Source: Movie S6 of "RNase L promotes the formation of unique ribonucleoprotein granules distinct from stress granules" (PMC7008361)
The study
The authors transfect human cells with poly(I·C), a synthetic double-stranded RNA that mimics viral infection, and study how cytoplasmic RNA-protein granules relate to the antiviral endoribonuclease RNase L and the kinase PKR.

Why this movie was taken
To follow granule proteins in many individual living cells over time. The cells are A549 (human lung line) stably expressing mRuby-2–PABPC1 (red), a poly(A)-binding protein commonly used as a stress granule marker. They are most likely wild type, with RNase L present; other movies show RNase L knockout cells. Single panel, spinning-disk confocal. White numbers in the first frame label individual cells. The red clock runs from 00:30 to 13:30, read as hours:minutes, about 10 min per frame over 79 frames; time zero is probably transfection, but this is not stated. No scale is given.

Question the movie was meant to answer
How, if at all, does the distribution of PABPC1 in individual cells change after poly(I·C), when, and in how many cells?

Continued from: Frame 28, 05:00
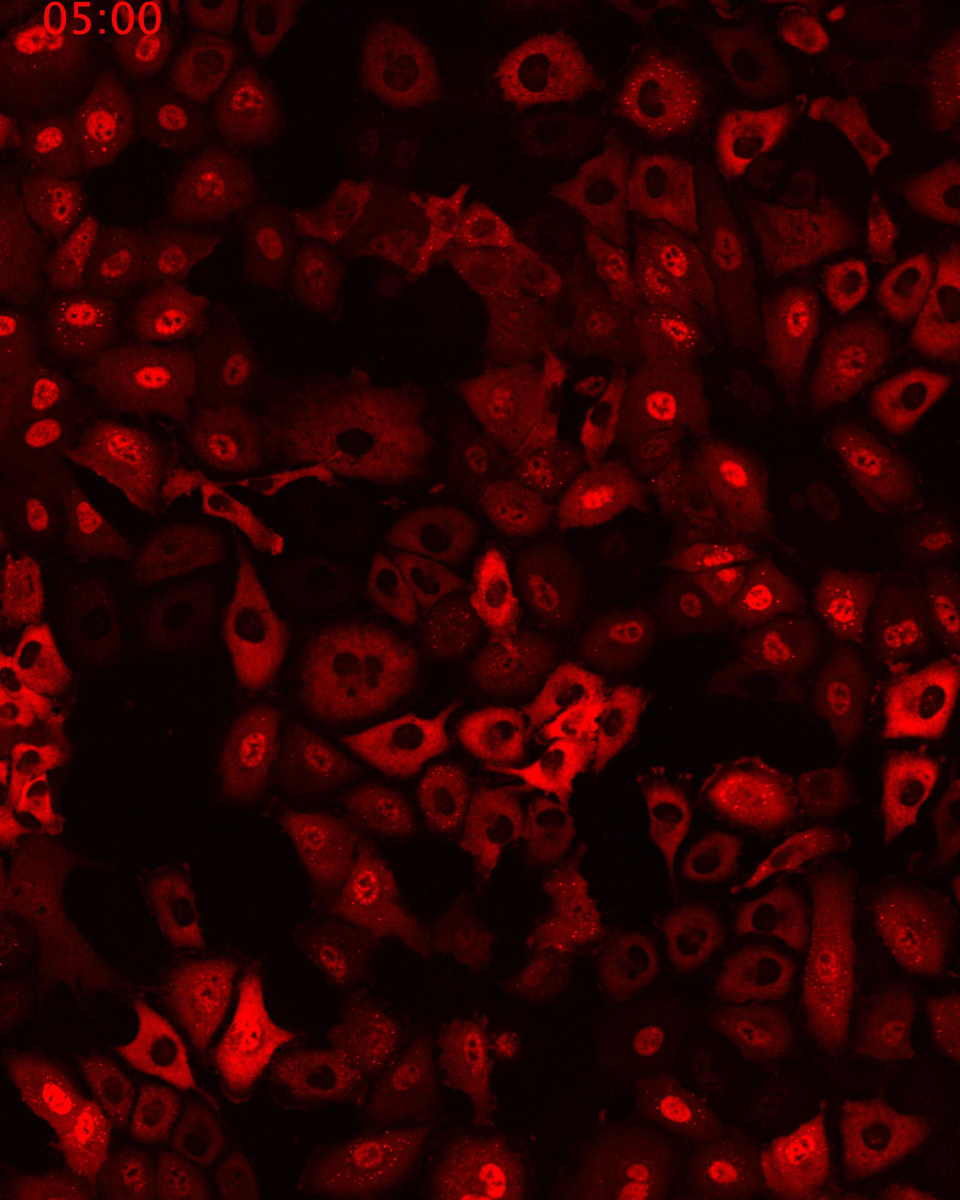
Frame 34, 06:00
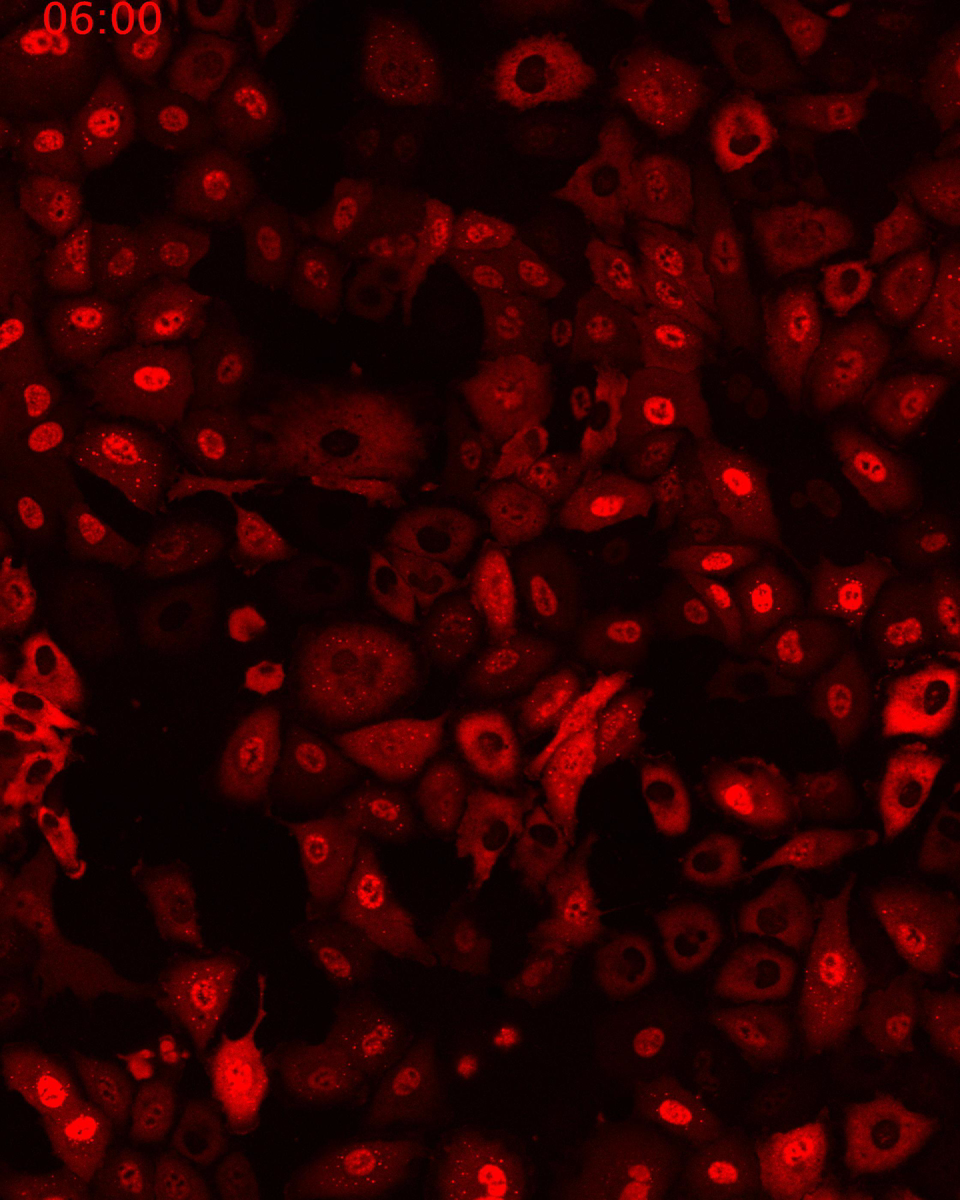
The antiviral response now reaches nearly three quarters of the population, by my estimate about 120 cells. A smooth spindle-shaped cell left of centre gains puncta by 05:10 and has largely lost its nuclear void by 05:40, again granules before import. The large cell near the top, punctate at 05:00, also fills its nucleus by 05:40, so its granule stage was transient rather than a separate outcome.

A triangular lower left cell keeps conspicuous puncta as its nucleus brightens, so import need not dissolve granules; these may simply stand out as diffuse cytoplasmic PABPC1 falls. The bright left-edge cluster and two right-edge cells still exclude PABPC1 from their nuclei, perhaps because they received little dsRNA or sense it poorly.

Two unresponsive cells, left of centre and lower left, round up and become paired bodies, probably dividing. The collapsed lower central body has not respread in an hour, which supports death, and its neighbour, also a responder with PABPC1 in its nucleus, collapses similarly by 05:30.

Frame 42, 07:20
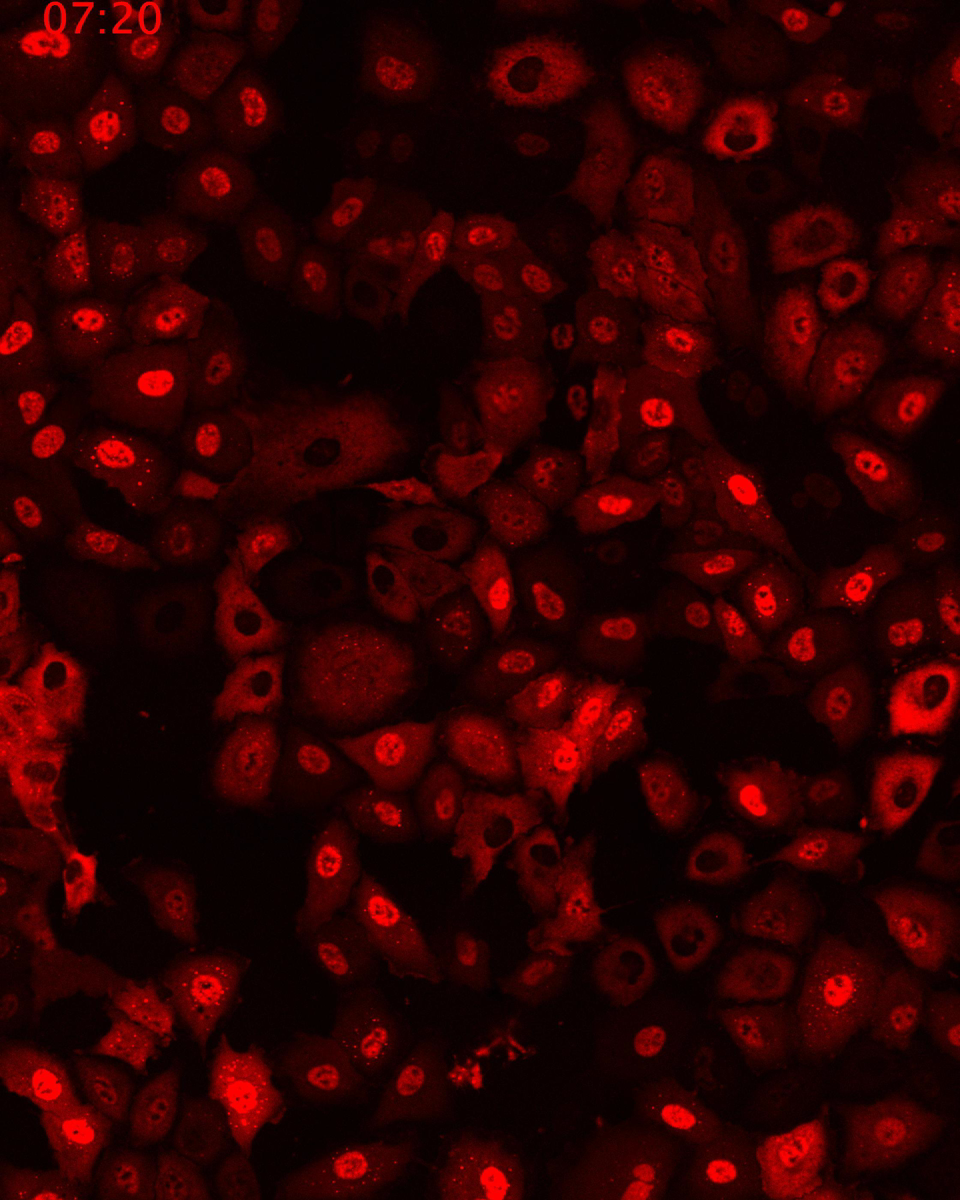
The antiviral response is still catching late cells and now reaches about four fifths of the population, but in one early responder it is reversing. Cell 2 at the upper right, punctate by 02:00 with a filled nucleus by 02:20, has lost its puncta, and by 07:20 its nucleus is back to about two thirds of the cytoplasmic level. PABPC1 is probably regaining cytoplasmic poly(A) sites as RNase L activity falls and mRNA is replaced. Most established responders keep bright nuclei.

The left-edge cluster, which I had suggested might sense dsRNA poorly, was partly just delayed: several of its cells gain puncta by 07:10 and are losing their nuclear voids by 07:20, though its uppermost cell still excludes PABPC1.

The lower left pair confirms division. Both daughters gain puncta from about 06:40 and have lost their voids by about 07:10, so recent mitosis does not protect them. The other pair, left of centre, also respreads but stays smooth. In the large cell beside it, PABPC1 fills both nuclei by about 06:40 and puncta become fainter.

Of the two collapsed lower central bodies, one breaks into fragments from 06:40 and the other stays a lumpy compact body; neither respreads, strongly supporting death, probably by apoptosis.

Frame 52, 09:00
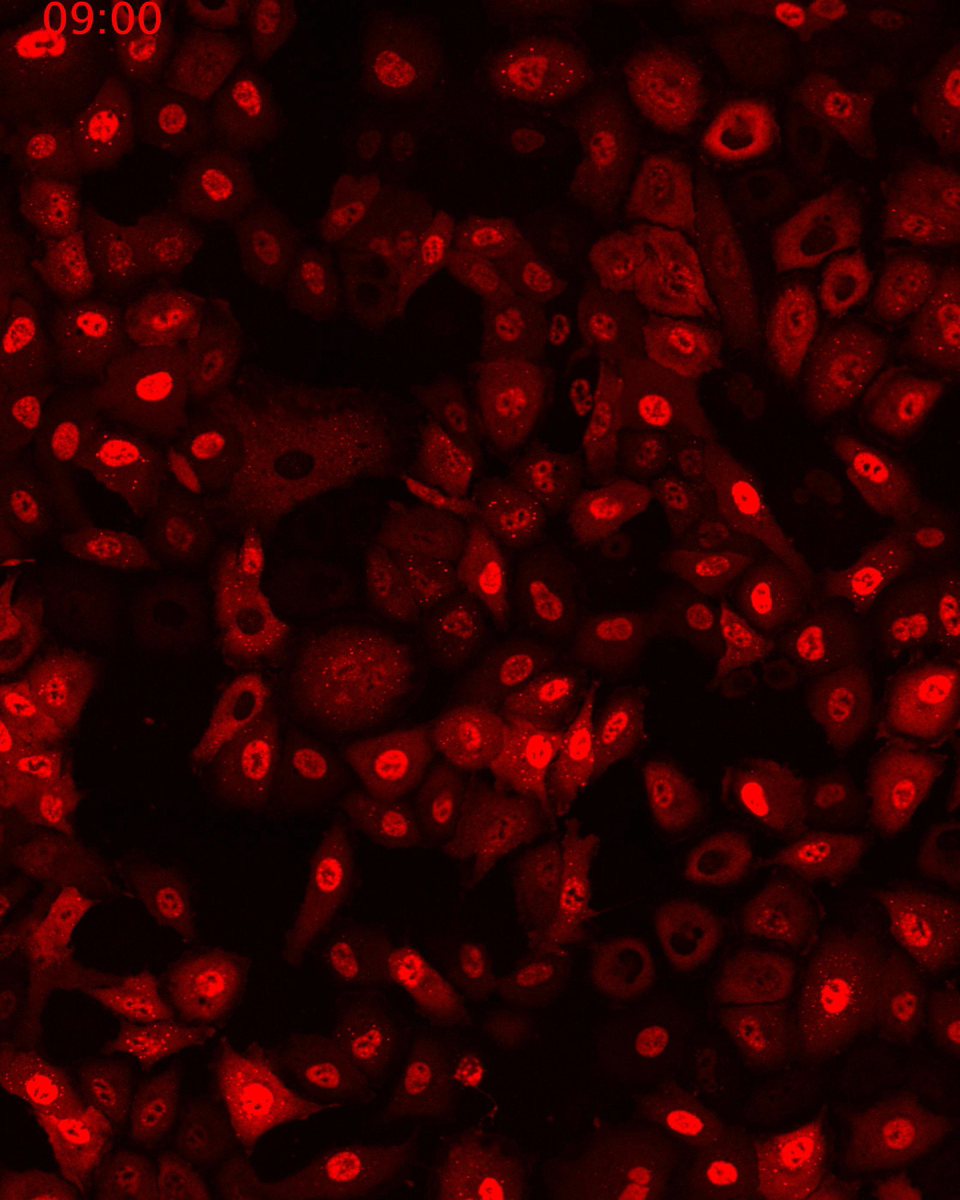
The antiviral response is now reaching most of the remaining holdouts, leaving perhaps 10 to 15% of cells excluding PABPC1 from their nuclei. The two bright right-edge cells, which I had suggested might receive or sense little dsRNA, fill their nuclei by about 08:10 and 08:30, and the uppermost left-edge cell follows by 08:30. Much of the variation is therefore in timing, probably how long each cell takes to cross the RNase L activation threshold.

The bright cell near the top has puncta and a filled nucleus by 08:30. Of the smooth daughters left of centre, one gains puncta by 08:50 and its void is fading, while its sister is only starting and keeps a dark nucleus. In the large cell beside them, puncta that had faded are conspicuous again. The large cell left of centre has puncta but still excludes PABPC1 from its nucleus, fitting granules before import.

The shift is not permanent in every cell. Cell 2 at the upper right now keeps its nucleus at about half the cytoplasmic level, with no clear puncta, and several upper central responders regain cytoplasmic PABPC1 and lose nuclear contrast. Cytoplasmic mRNA is probably recovering in these cells, while most early responders show no return. A few other cells at upper and lower right remain smooth with dark nuclei.

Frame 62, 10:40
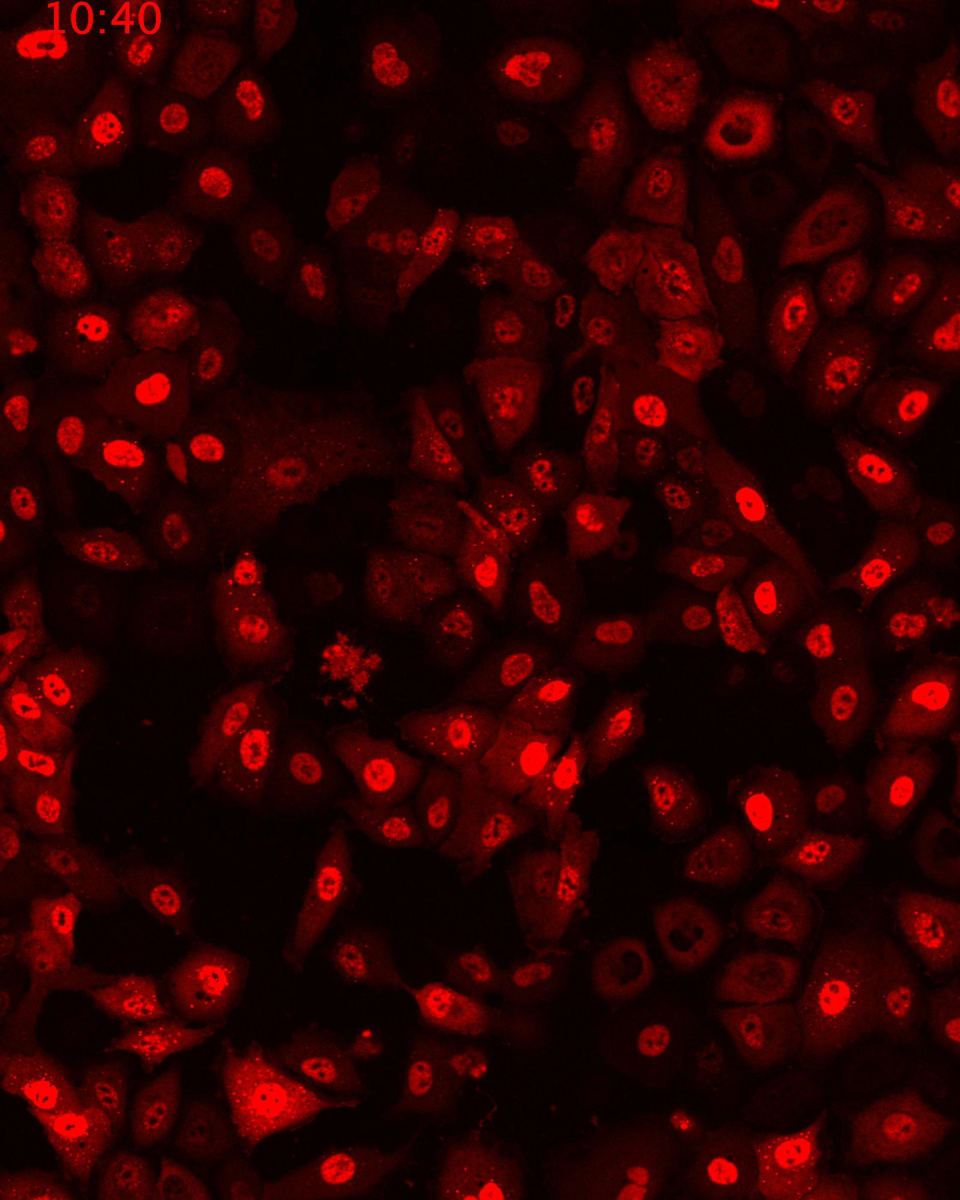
The antiviral response has now touched nearly every cell, and death among responders is becoming more common. The large cell left of centre, punctate with a dark nucleus at 09:00, loses its void by 09:40, and its nucleus then outshines the cytoplasm, supporting granules before import. The daughter pair left of centre completes import by 09:20 and 09:30. A small upper right holdout, a lower right cell and several left-side cells also fill their nuclei. Only a handful still clearly exclude PABPC1, including the bright upper right cell and two lower right neighbours, so either their RNase L has not crossed threshold or they escaped dsRNA.

Other nuclei dim because responders are recovering. Cell 2 at the upper right still holds more PABPC1 in its cytoplasm, though its void is partly refilling, and a triangular lower right responder, with a bright nucleus since about 07:40, begins regaining cytoplasmic signal after 10:00.

The large multinucleate cell beside the daughter pair, punctate and intact at 09:40, is a compact lobed mass by 09:50 and breaks up further. One lower right responder collapses by 09:20, and a punctate lower central cell does so after 10:00. Abrupt collapse and fragmentation suggest apoptosis, probably downstream of RNase L, though PKR or other dsRNA sensing could contribute. Most responders survive, so PABPC1 relocation does not itself mean imminent death.

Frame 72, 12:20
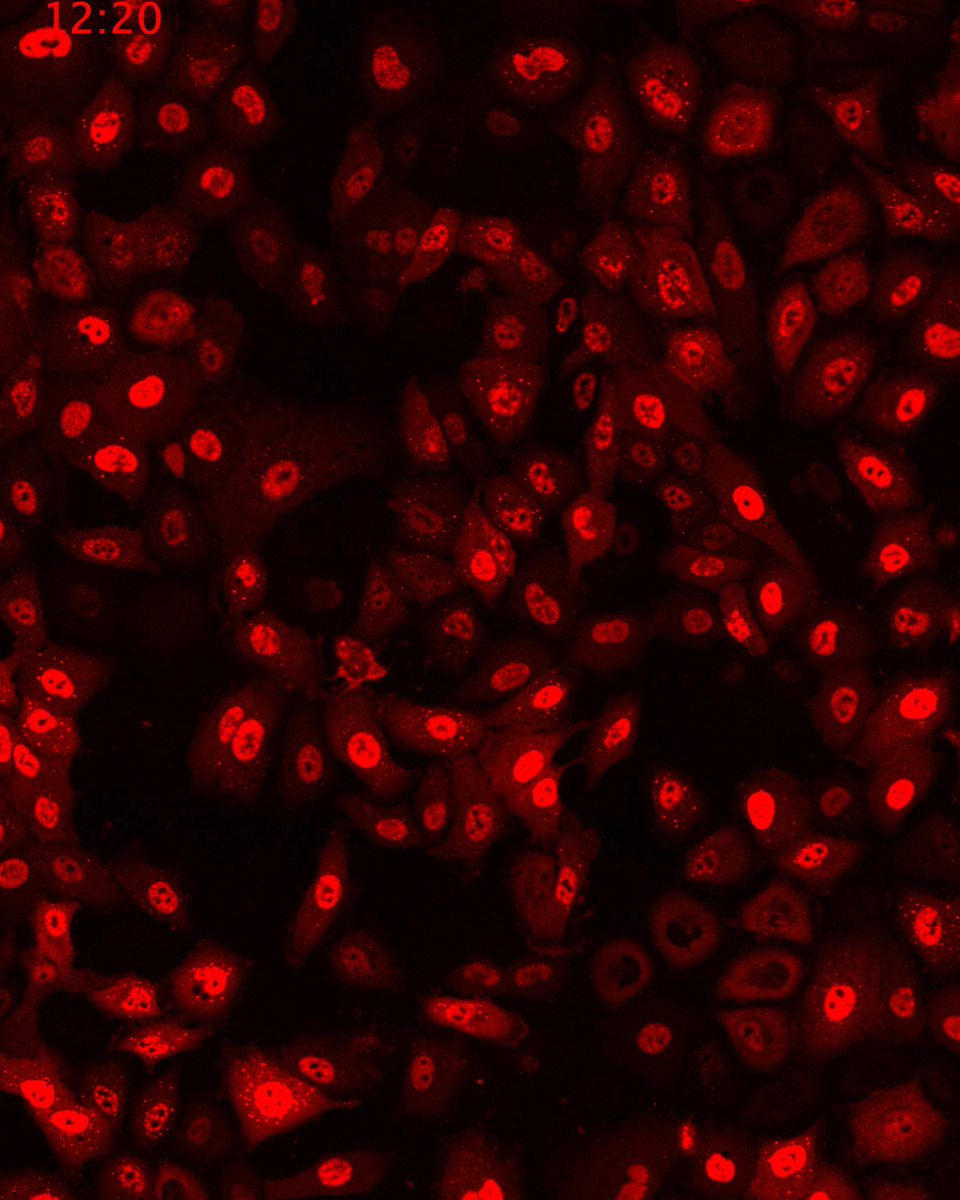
The antiviral response is now repeating in cells that had partly recovered. Several upper central responders, whose cytoplasm had regained PABPC1, form fresh puncta from about 11:30, and nuclear contrast begins to rise again in some. Cell 2 at the upper right is starting to follow. This probably reflects renewed RNase L activity meeting newly made mRNA. Elsewhere recovery continues: in the triangular lower right responder the cytoplasm brightens until the nucleus barely stands out at 12:00, and in a lower right neighbour whose void had partly filled by about 08:00 the nucleus is dark again. Most responders, however, remain spread with bright nuclei.

The bright upper right holdout gains puncta by 11:30 and its nuclear void has largely faded by 12:00, so it was delayed rather than resistant. In the large cell left of centre and the bright one near the top, the nucleus stands out more strongly against a dimmer cytoplasm, fitting ongoing import as cytoplasmic mRNA falls.

The collapsed multinucleate cell left of centre did not keep disintegrating, as I had implied: its lobes merge into a compact body with spiky processes by 11:30, and it stays attached. It may be partly recovering, or be a dying, contracted cell. Fragments near the lower centre disperse by 11:30, supporting death there.

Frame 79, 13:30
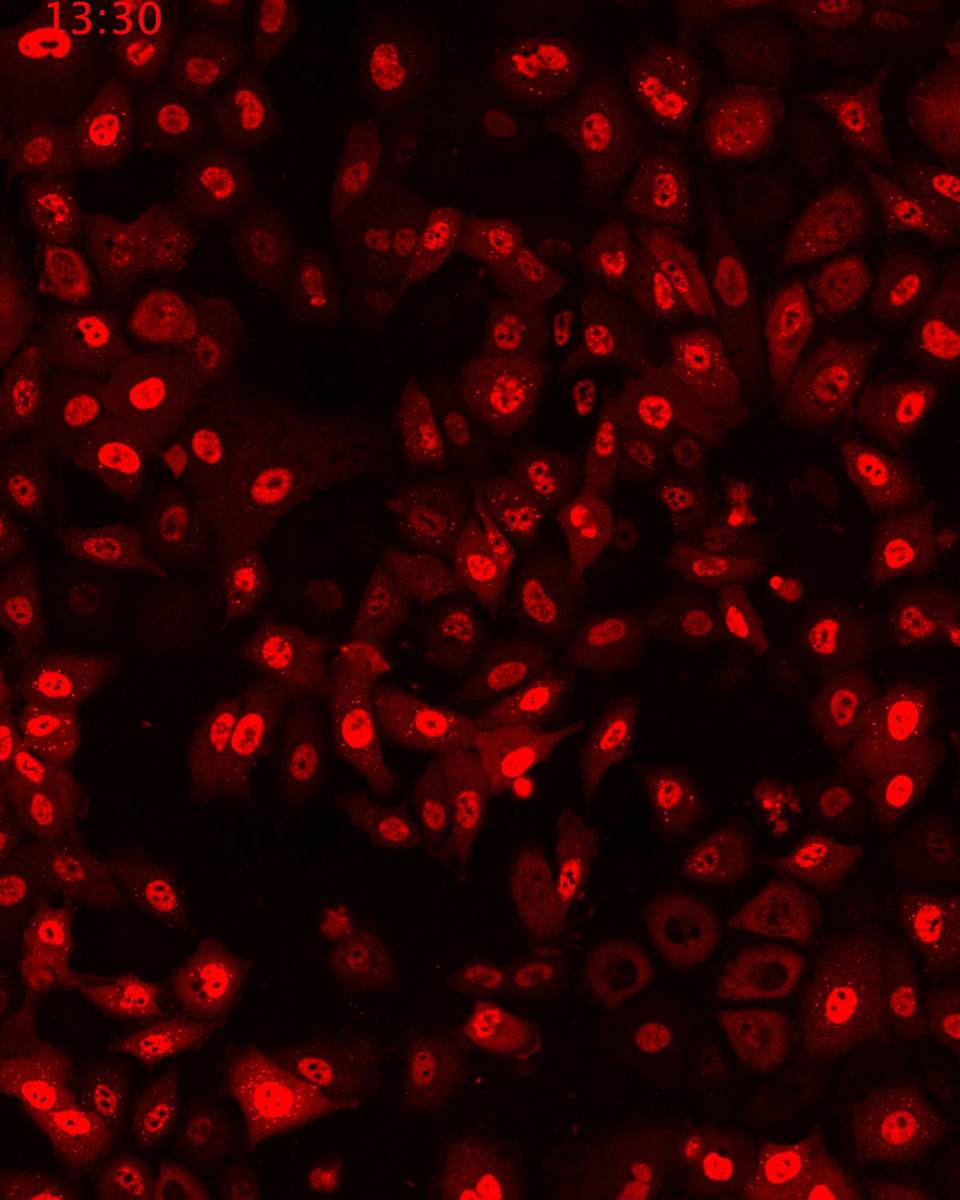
Cell death is now the most conspicuous change, alongside a second round of PABPC1 relocation in recovered cells. At least six responders collapse: one near the bottom edge by 12:30, one right of the lower centre by 12:50, one right of centre by 13:00, its neighbour and a lower central cell by 13:20, and the lower left spindle cell by 13:30. All were spread with bright nuclei, then contracted within about 10 to 20 minutes, and two have broken into clusters of bodies. This fits apoptosis, probably triggered by prolonged RNase L activity or other dsRNA signalling. Many equally bright neighbours survive, so strong nuclear PABPC1 does not predict when a cell dies.

The triangular lower right responder, which had regained cytoplasmic PABPC1, forms new puncta from 12:50 as its nucleus brightens again, and cell 2 at the upper right is punctate by 12:30 with its nucleus outshining the cytoplasm by 13:00. Both repeat the original order, granules then import, so cells can respond more than once. Three lower right neighbours exclude PABPC1 at the end: two stayed smooth with dark nuclei throughout, and the third had responded weakly and recovered. The collapsed multinucleate cell stays compact against an elongating neighbour, so recovery looks less likely.

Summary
In unstressed A549 cells, PABPC1 stays cytoplasmic, largely because it binds poly(A) mRNA there. Cytosolic dsRNA can activate PKR, which blocks translation initiation, and OAS–RNase L, which degrades mRNA. Until 00:50 every cell I could judge kept PABPC1 smooth and out of the nucleus. Small puncta appeared in a few cells by 01:00. In followed cells the nuclear void then filled within roughly 20–60 minutes, the cytoplasm dimmed, and the nucleus usually became the brightest compartment. RNase L probably destroyed the mRNA, freeing PABPC1 for import.

By eye, about 20 cells had responded at 01:30, 40 at 02:20, half the population by 04:00, nearly three quarters by 06:00 and 85–90% by 09:00. Most apparent holdouts proved late. Unresponsive cells kept dividing, and some of their daughters later responded. Most responders kept bright nuclei, but a minority regained cytoplasmic PABPC1 from about 07:00, and several of these formed puncta again from about 11:30. Scattered deaths began around 05:00; at least six more cells collapsed between 12:20 and 13:30.

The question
PABPC1 changes in two ways: it gathers into small cytoplasmic puncta, then accumulates in the nucleus. Onset runs from about 01:00 to nearly 12:00, and all but a few cells respond at some point. In some the change reverses and then repeats. The frames at 00:30, 02:20, 05:00, 09:00 and 13:30 show the progression; 10-minute steps show the order in single cells.

The movie answers clearly what happens and when, and only approximately in how many cells, because I counted by eye while cells divided and died. It cannot by itself prove RNase L dependence or identify the puncta. In a companion movie of the same length, probably the knockout though it has no caption, nuclei mostly stay dark to 13:30 and a few cells form granules. In other work, poly(I·C) sends PABPC1 to the nucleus and to RNase L-dependent bodies in wild-type A549 cells, but to stress granules in RNase L knockouts (PMC9651596). Small, dispersed puncta persisting despite probable mRNA loss would suit such bodies, but a second marker is needed.

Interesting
1. The response can reverse and recur. Cell 2 at the upper right filled its nucleus by 02:20, fell back to a nucleus half as bright as its cytoplasm by 09:00, then formed puncta again by 12:30 and refilled by 13:00. A lower right cell and several upper central cells did the same less completely. RNase L may switch off and on as 2-5A is degraded and remade. Sure of the redistribution, unsure of the cause. Follow a live mRNA reporter with PABPC1, and block 2-5A breakdown.

2. Sister cells respond close together: pairs became punctate within about 20 minutes of each other near 03:30, 06:40 and 09:00. They may inherit similar dsRNA, OAS or RNase L levels. Moderately sure; only a few pairs were followed, and neighbours share surroundings. Track lineages with labelled poly(I·C), comparing sisters with unrelated neighbours.

3. Death is poorly predicted by nuclear PABPC1. Some responders stay spread for over ten hours, while equally bright neighbours collapse within 10–20 minutes. A separate death threshold may exist, since in other work RNase L drives apoptosis through ZAKα (PMC11251458). Sure of the variation, unsure of the cause. Add a live caspase reporter, and compare caspase inhibition with RNase L, PKR or ZAK knockout.

